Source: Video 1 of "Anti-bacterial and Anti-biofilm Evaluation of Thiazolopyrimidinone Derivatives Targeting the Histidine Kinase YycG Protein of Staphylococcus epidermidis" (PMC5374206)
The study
The authors test synthetic compounds designed against the bacterial histidine kinase YycG on S. epidermidis, both as free cells and in biofilms. One assay films bacteria in a microfluidic channel under shear flow, with or without a compound.

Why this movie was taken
Going by file order, it is the negative control (DMSO solvent, no compound) for four movies with derivatives; no label in the frames confirms this. S. epidermidis ATCC 35984, a biofilm-positive strain, was seeded into a BioFlux channel and left 1 h at 37°C to attach. Fresh TSB medium was then flowed through at 0.15 dyn/cm². Single bright-field view, no fluorescent marker; grey levels show only how light passes through the sample. Images were taken every 10 min for up to 16 h, which fits the 97 frames. The related figure gives 10 times original magnification; there is no scale bar or printed clock.

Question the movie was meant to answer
Without any inhibitor, how do the bacteria in the channel change in number, arrangement and coverage over time under flow?

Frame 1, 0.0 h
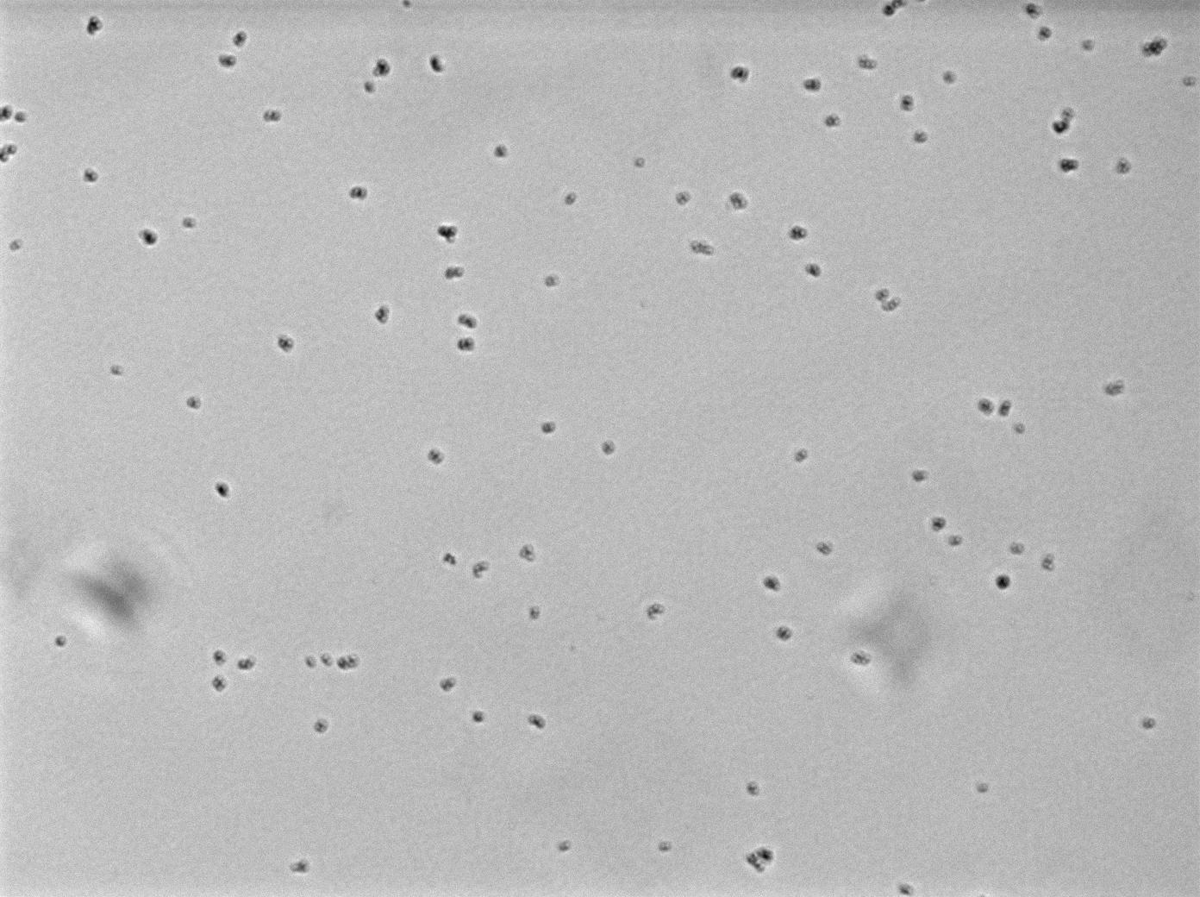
Staphylococcus epidermidis ATCC 35984 is being filmed as it starts to colonise the wall of a flow channel. These cocci are non-motile, so they reach the wall by settling and spread over it mainly by dividing or by being carried in the flow. In other work, surface proteins such as the autolysin AtlE, together with extracellular DNA, help the first cells attach. The polysaccharide PIA, made by the ica operon that this strain carries, and the protein Aap then bind daughter cells to each other. The kinase YycG senses conditions at the envelope and, with YycF, regulates cell-wall turnover, which growth requires; silencing yycG or yycF in this species roughly halves biofilm at 6 h or more (PMC5405149). The supplement lists this movie as the DMSO control, so it tests how far growth and cohesion outpace the loss of cells to shear while fresh TSB supplies nutrients and no compound acts.

After the hour of attachment, the population is sparse: roughly 80 to 90 small bodies are scattered over a mostly bare surface. Many are single spots or doublets, consistent with cocci that remain joined after division, and only a few are larger clumps, so there is no biofilm yet. The small groups could have settled already joined or divided during the hour. One frame cannot show which bodies are firmly attached or still viable.

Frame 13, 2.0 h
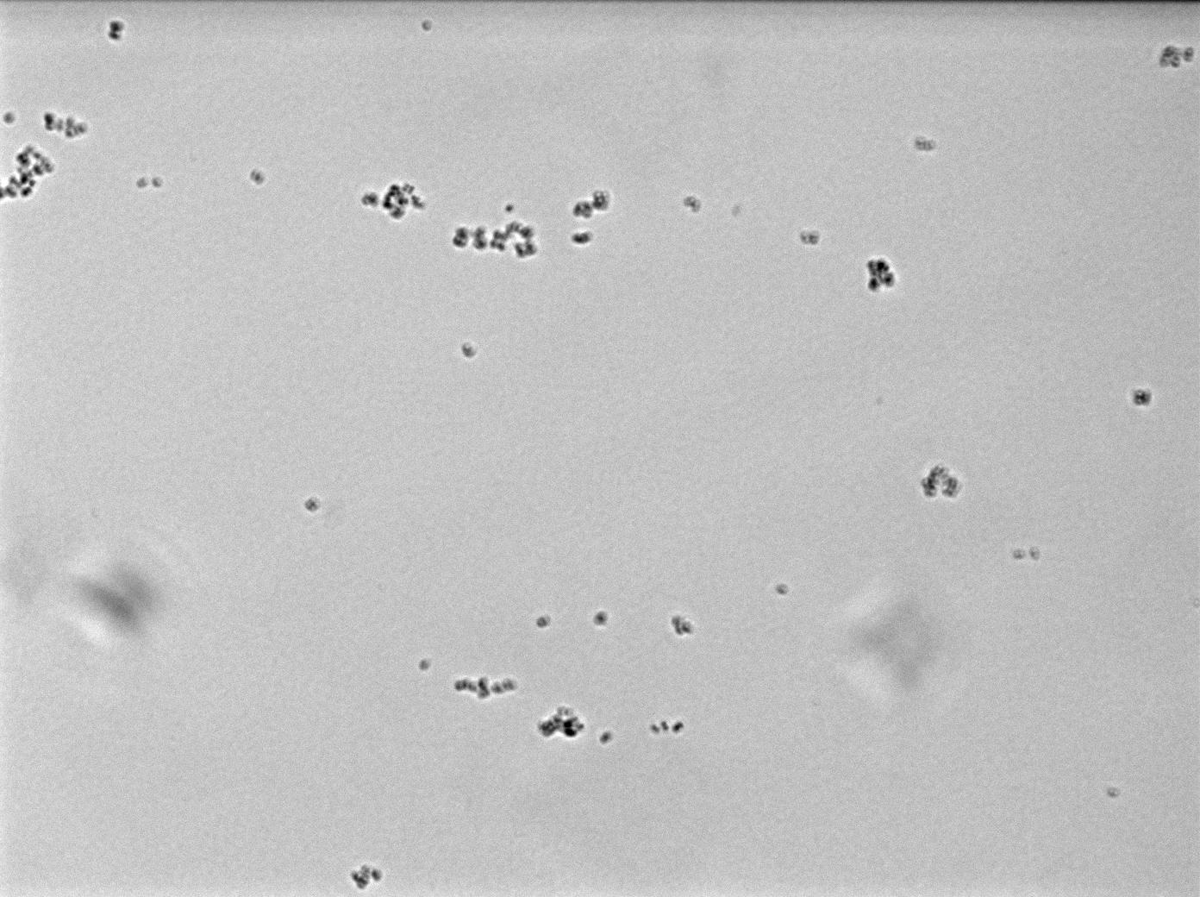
The population is splitting into two outcomes: most founders are lost from the wall, while a minority stay anchored and grow into microcolonies. Attached bodies fall steadily from about 80–90 to roughly 35–40. Weak settling alone does not explain this. In the companion movies with compounds, where cocci hardly multiply, about half to three-quarters of founder sites are still occupied at 2.0 h, against about one in ten here. Loss therefore probably goes with growth, as dividing cells remodel their walls, shift position and shed daughters. Small groups are not safe either: two that had held their places since about 0.7 h vanished between 1.2 and 1.5 h.

Where cells hold on, repeated division builds clusters. One group of a few cocci became a cluster of at least ten, its upstream end nearly fixed while it lengthened in the direction that loose cells travel. This gradual enlargement favours division over capture, though captured drifters could contribute. A small clump beside this cluster moved progressively away along that axis, probably shed daughters sliding or rolling with the flow.

PIA, Aap or incomplete daughter separation could supply the cohesion, but bright field cannot distinguish them. Coverage remains sparse, so these are microcolonies, not yet biofilm.

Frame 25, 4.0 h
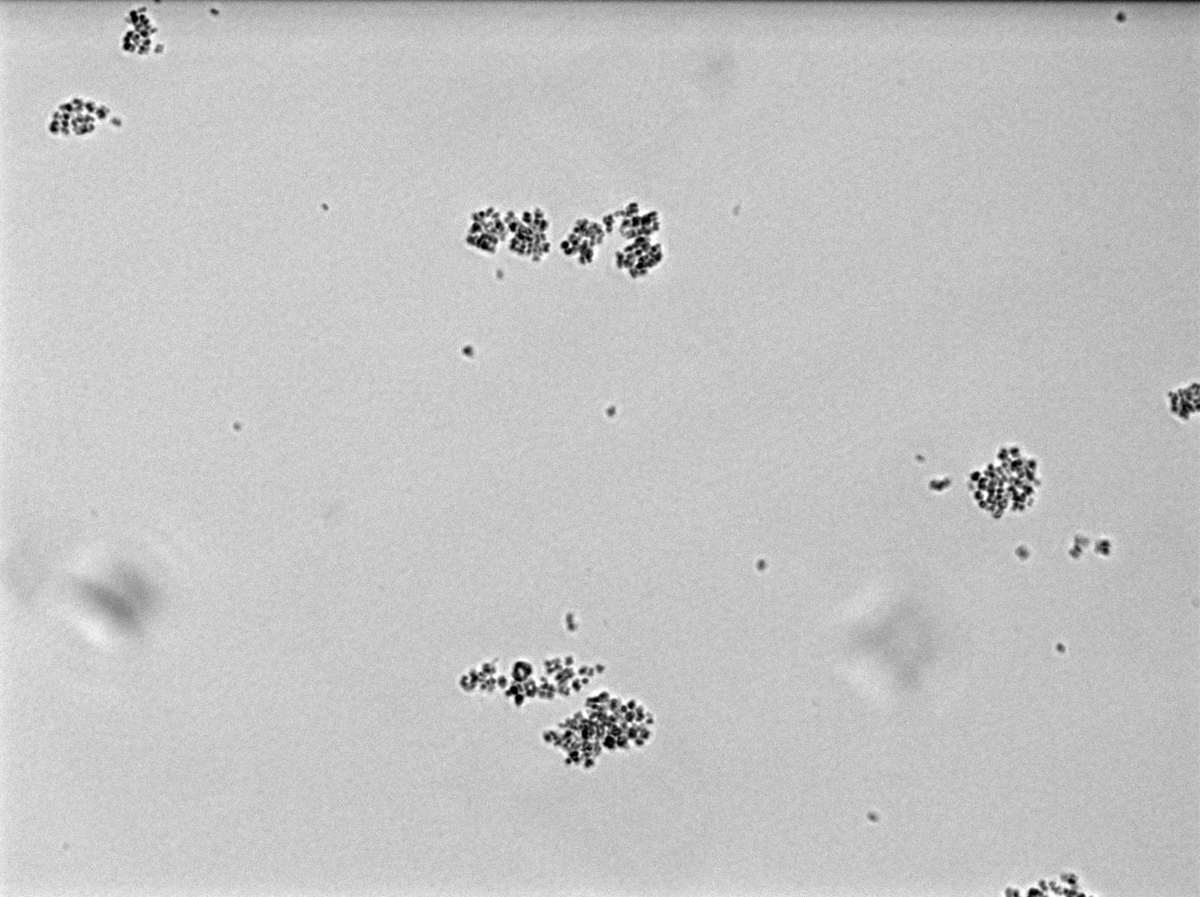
Growth is now concentrated in a few cohesive microcolonies, while whole aggregates as well as single cells are lost to the flow. The mid-channel colony on the downstream side grew from about 8–10 cocci to roughly 45 while its projected area tripled. Its steady expansion supports division over capture and implies a doubling time of about 50–75 min, if few cells were gained, lost or hidden.

Cohesion exceeds wall attachment in places: this colony slid downstream as a unit, leaving a few cocci at its original site with no visible cells linking the two by 3.7 h. Clusters farther upstream also moved whole. By 2.9 h one was gone from beside its neighbour and a compact ball sat just downstream, where a short chain of cocci had been, so the cluster had probably rolled onto that chain. The large cluster nearest the inflow had slid as well. By 3.0 h both places were empty and a compact aggregate of about 35 cells, probably one of them, stood farther downstream; it was gone by 3.4 h. Such staged moves suggest rolling or sliding along the wall rather than a clean release. Loose S. aureus clumps also shed cells and roll downstream at low shear in this type of channel (PMC6637047).

A persistent single coccus was a pair at 3.5 h but single again at 4.0 h, probably having divided and lost a daughter. Most of the wall remains bare, and division seems to be feeding both microcolonies and dispersal.

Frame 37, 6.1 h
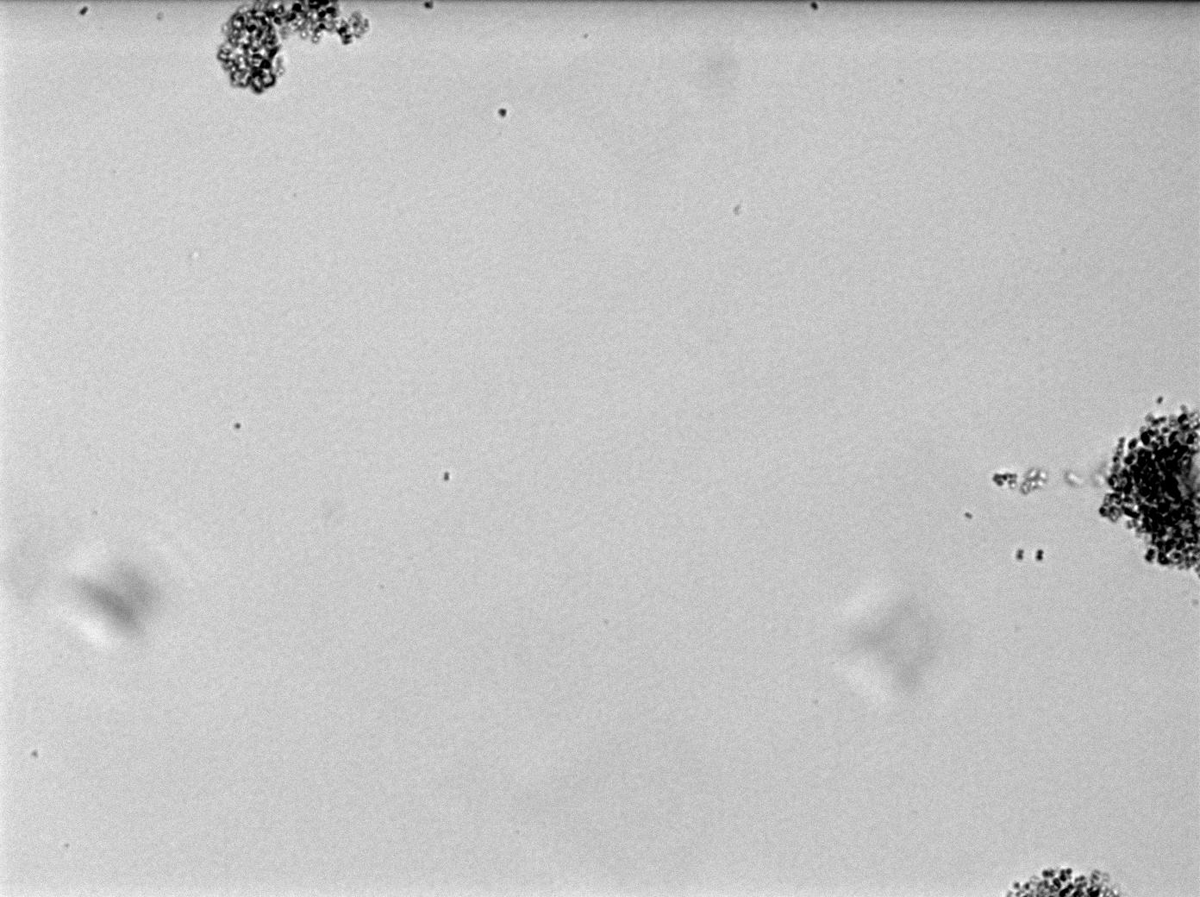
Cohesion now clearly outruns anchorage: the microcolonies keep growing, but most leave the wall as whole aggregates. The row of four clusters vanished between 4.4 and 4.5 h. The large paired colonies went between 5.1 and 5.4 h and were caught partway: at 5.2 h they had shifted downstream, folded into a thicker body with parts lifted out of focus, and torn away from a small upstream remnant that was soon lost too. Both departures left bare wall, so the bond to the surface failed before most bonds between cells. Drag on a growing colony probably rises faster than its few wall contacts can resist.

The surviving downstream colony thickened into layers, darkening as cells stacked and some lifted out of focus. Division probably supplied most of this growth, but the colony also slid onto a small neighbouring cluster and absorbed it by 5.4 h. It creeps downstream trailing a string of cocci back to those left at its first site. Some of the string is raised off the wall, which suggests a stretchy matrix tether, either unseen earlier or newly grown.

Near the upstream channel edge, two clusters became one hooked mass by 5.6 h, probably by merging as they slid together. A third gathered into a compact block with one side lifted off the focal plane, moved downstream and was gone by 5.7 h.

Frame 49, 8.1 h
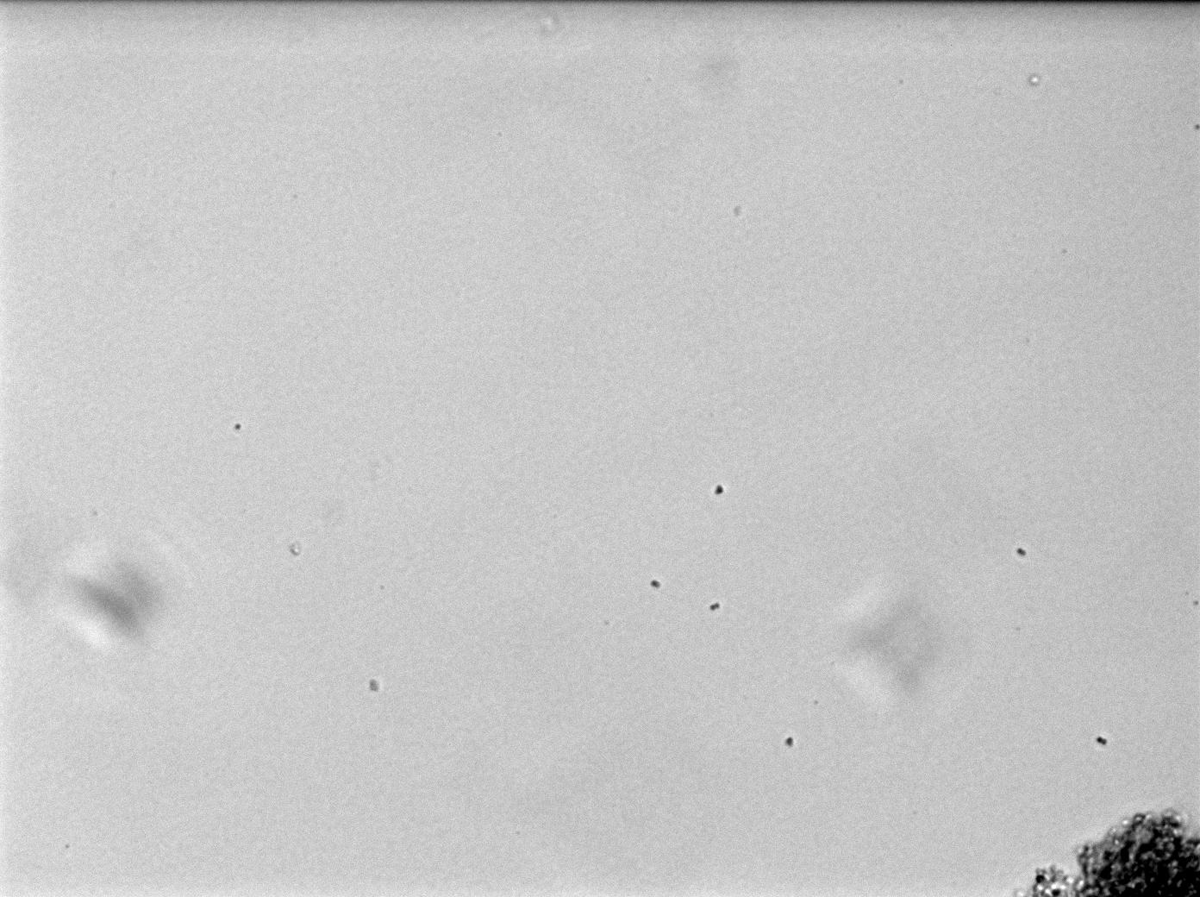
This stretch of wall has lost nearly all its established biomass, because anchorage keeps failing before microcolonies can join into a biofilm here. The hooked mass near the upstream channel edge went between 6.2 and 6.4 h. The downstream colony crept on, stretching its string of cocci, until by 6.6 h it was mostly out of view; by 6.7 h its last edge, the string and the upstream anchor had all disappeared. Loss of the anchor too suggests that drag passed along the tether pulled it free, though the colony itself may only have slid out of view.

Beside that site, a small founder group held its place throughout. By 6.4 h a row of cocci lay just downstream; later the founder grew to about four cells at 7.4 h and was a pair by 7.7 h. It is probably dividing and shedding daughters, feeding dispersal rather than colony growth.

The one large remaining colony, partly out of view, enlarged and stacked, then by 7.7 h shifted downstream, leaving a small trailing cluster. Other scattered cells mostly change between frames, so they are probably passing or only briefly attached.

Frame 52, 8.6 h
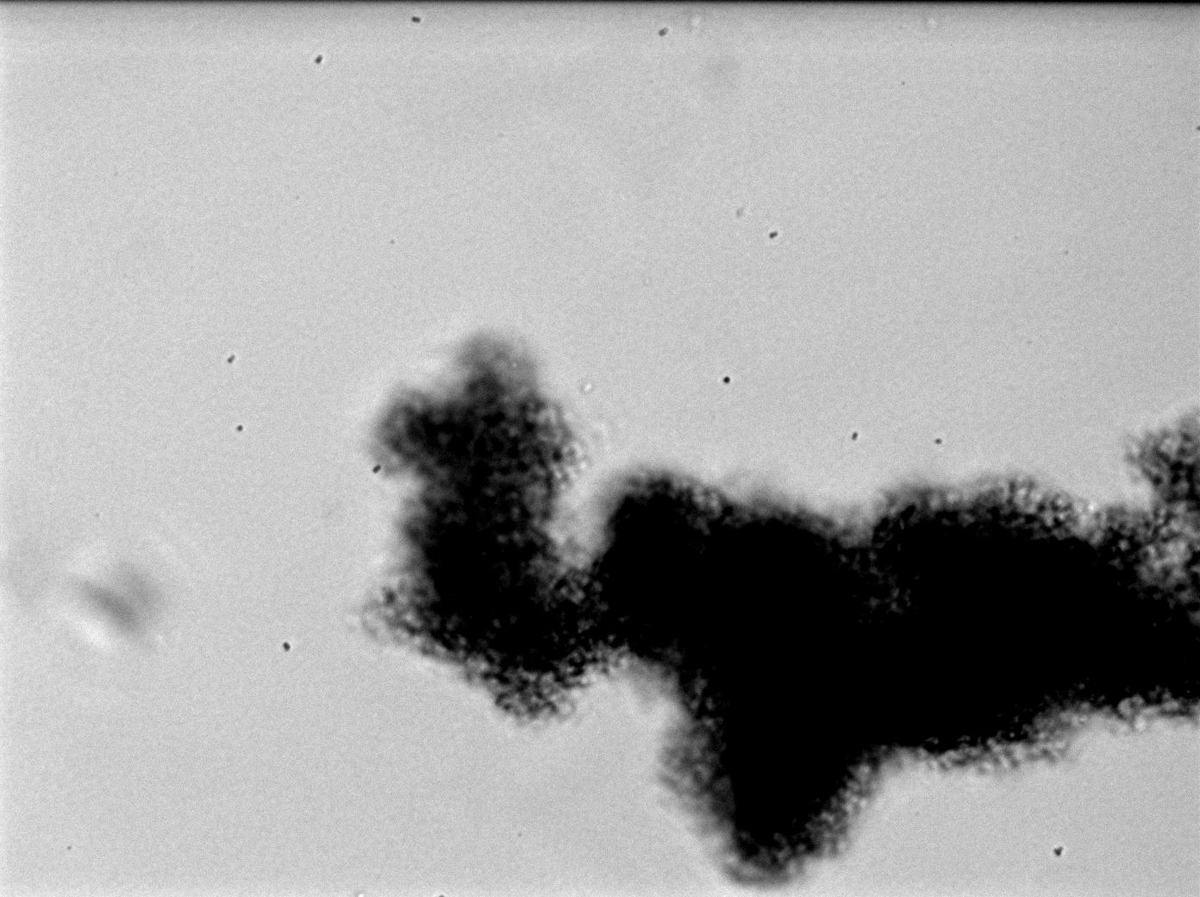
A huge cohesive aggregate has drifted in from upstream, so the jump in coverage is transport rather than local growth. Its leading end entered by 8.3 h and had almost crossed the view by 8.4 h. The mass then moved less than half as far by 8.6 h, keeping its lobes and the narrow neck between them. A free body would probably cross in seconds at this shear, so wall contact or stretchy tethers must be slowing it. Stacked cells block the light, and blurred margins lie out of focus. The lobes suggest merged microcolonies, probably sloughed upstream and held by PIA, Aap or extracellular DNA.

The large colony near the downstream edge changed outline at 8.4 h and was gone by 8.6 h. Diverted flow or contact outside the view may have dislodged it.

Cells elsewhere in the channel evidently built biofilm-scale biomass that this stretch of wall did not. Whether the aggregate will re-anchor is unclear.

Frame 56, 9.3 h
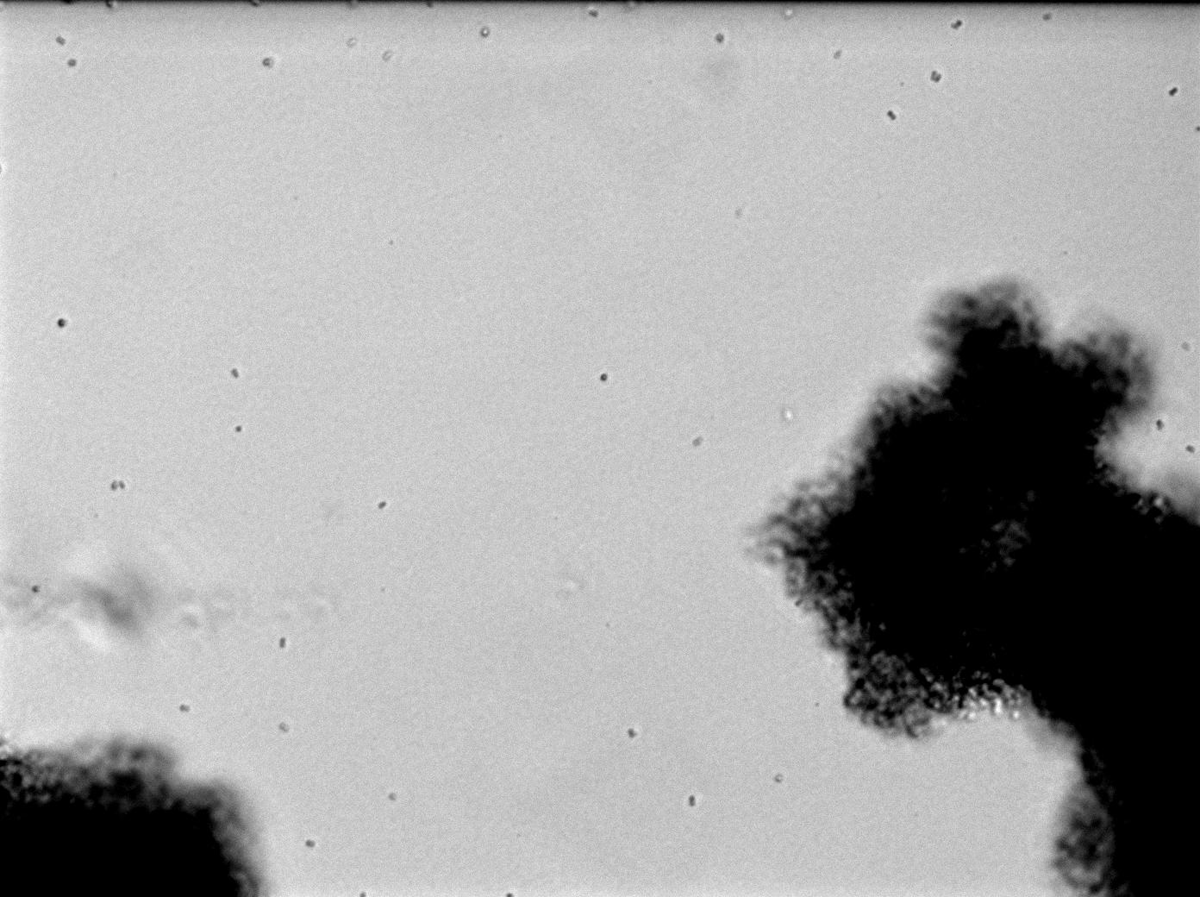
The huge aggregate is braking rather than washing through. Its trailing end advanced about a quarter of the view width between 8.6 and 8.9 h, but less than a tenth from then to 9.3 h. That end is drawn into an upstream-pointing tip, and from 8.8 h a faint, out-of-focus row of cocci lies upstream and roughly in line with it. The row is densest toward the inflow and thins to isolated beads before reaching the tip. It could be a matrix tether held off the wall, or a streamer trailing from biomass farther upstream. Contact farther downstream could also be slowing the mass.

As the front slows, the mass folds and compacts. The trailing lobe closes against the main body, the gap between them filling by 9.3 h, while the whole end shifts sideways toward the far channel edge. Such bending without fracture suggests a soft, viscoelastic matrix; division probably adds to the filling and to the rounded lobes.

A second dense mass entered from upstream at 8.8 h and also advances ever more slowly. More single cocci and doublets are present, mostly changing place, probably shed from this biomass, although one small body still holds its spot on the wall.

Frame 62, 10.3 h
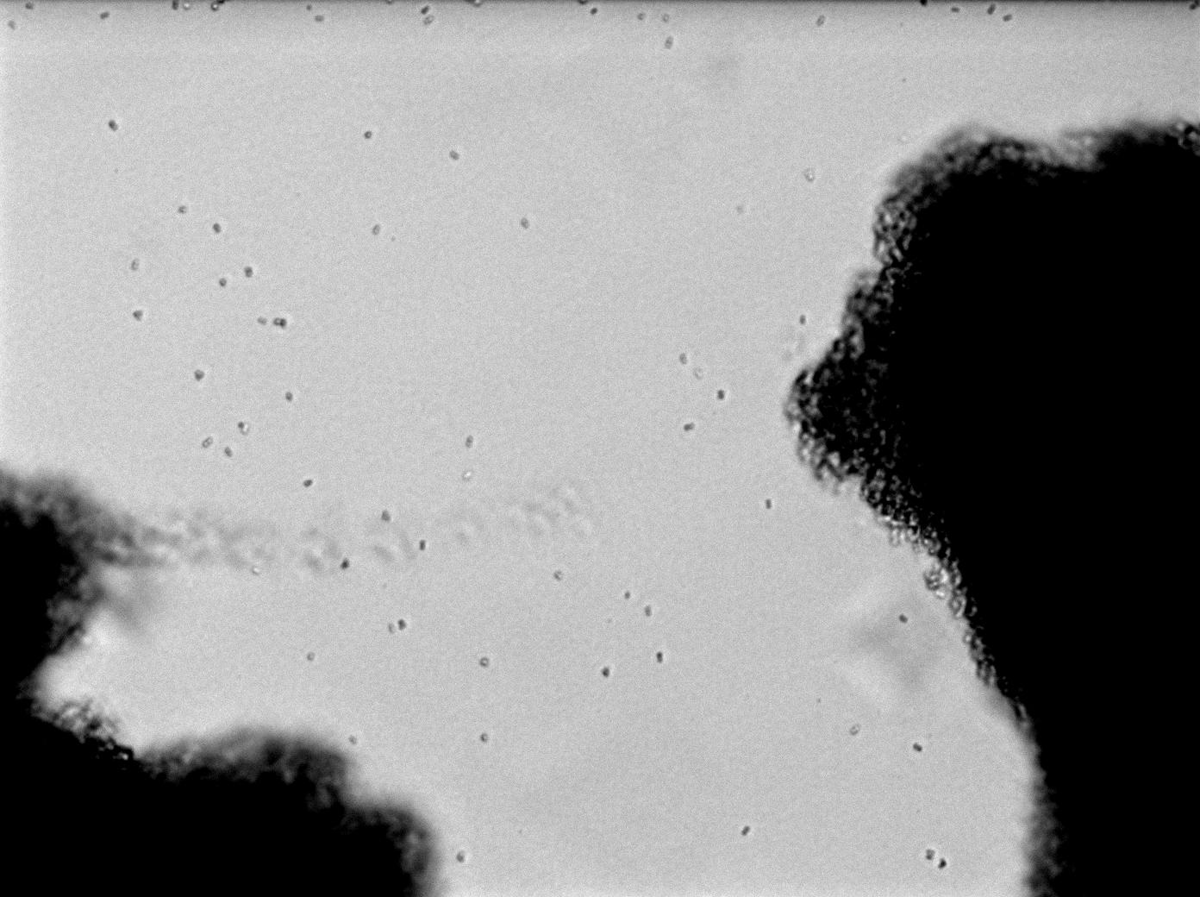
The huge aggregate has stopped travelling downstream but not moving: its upstream face turns and bulges toward the far channel edge. The tip of 9.3 h swings round to become the corner nearest that edge, while the lower corner moves across and becomes the new upstream point. After 9.8 h the upstream face creeps slightly against the flow, which drag alone would not produce. Expansion by division is probable, although continued turning or compression against an obstruction beyond the view could contribute. Individual cocci on this face come into sharper focus, so the margin may now lie nearer the wall, but re-anchoring is not shown.

The suspended row of cocci lengthens downstream to mid-channel without visibly reaching the aggregate. Its base sits on a lobe of biomass that enters from 9.8 h, so it is more likely a streamer trailing from that biomass than a tether holding the aggregate back.

The second mass keeps creeping in. Loose cocci and doublets, mostly changing place between frames, are more numerous, suggesting continued shedding from upstream biofilm.

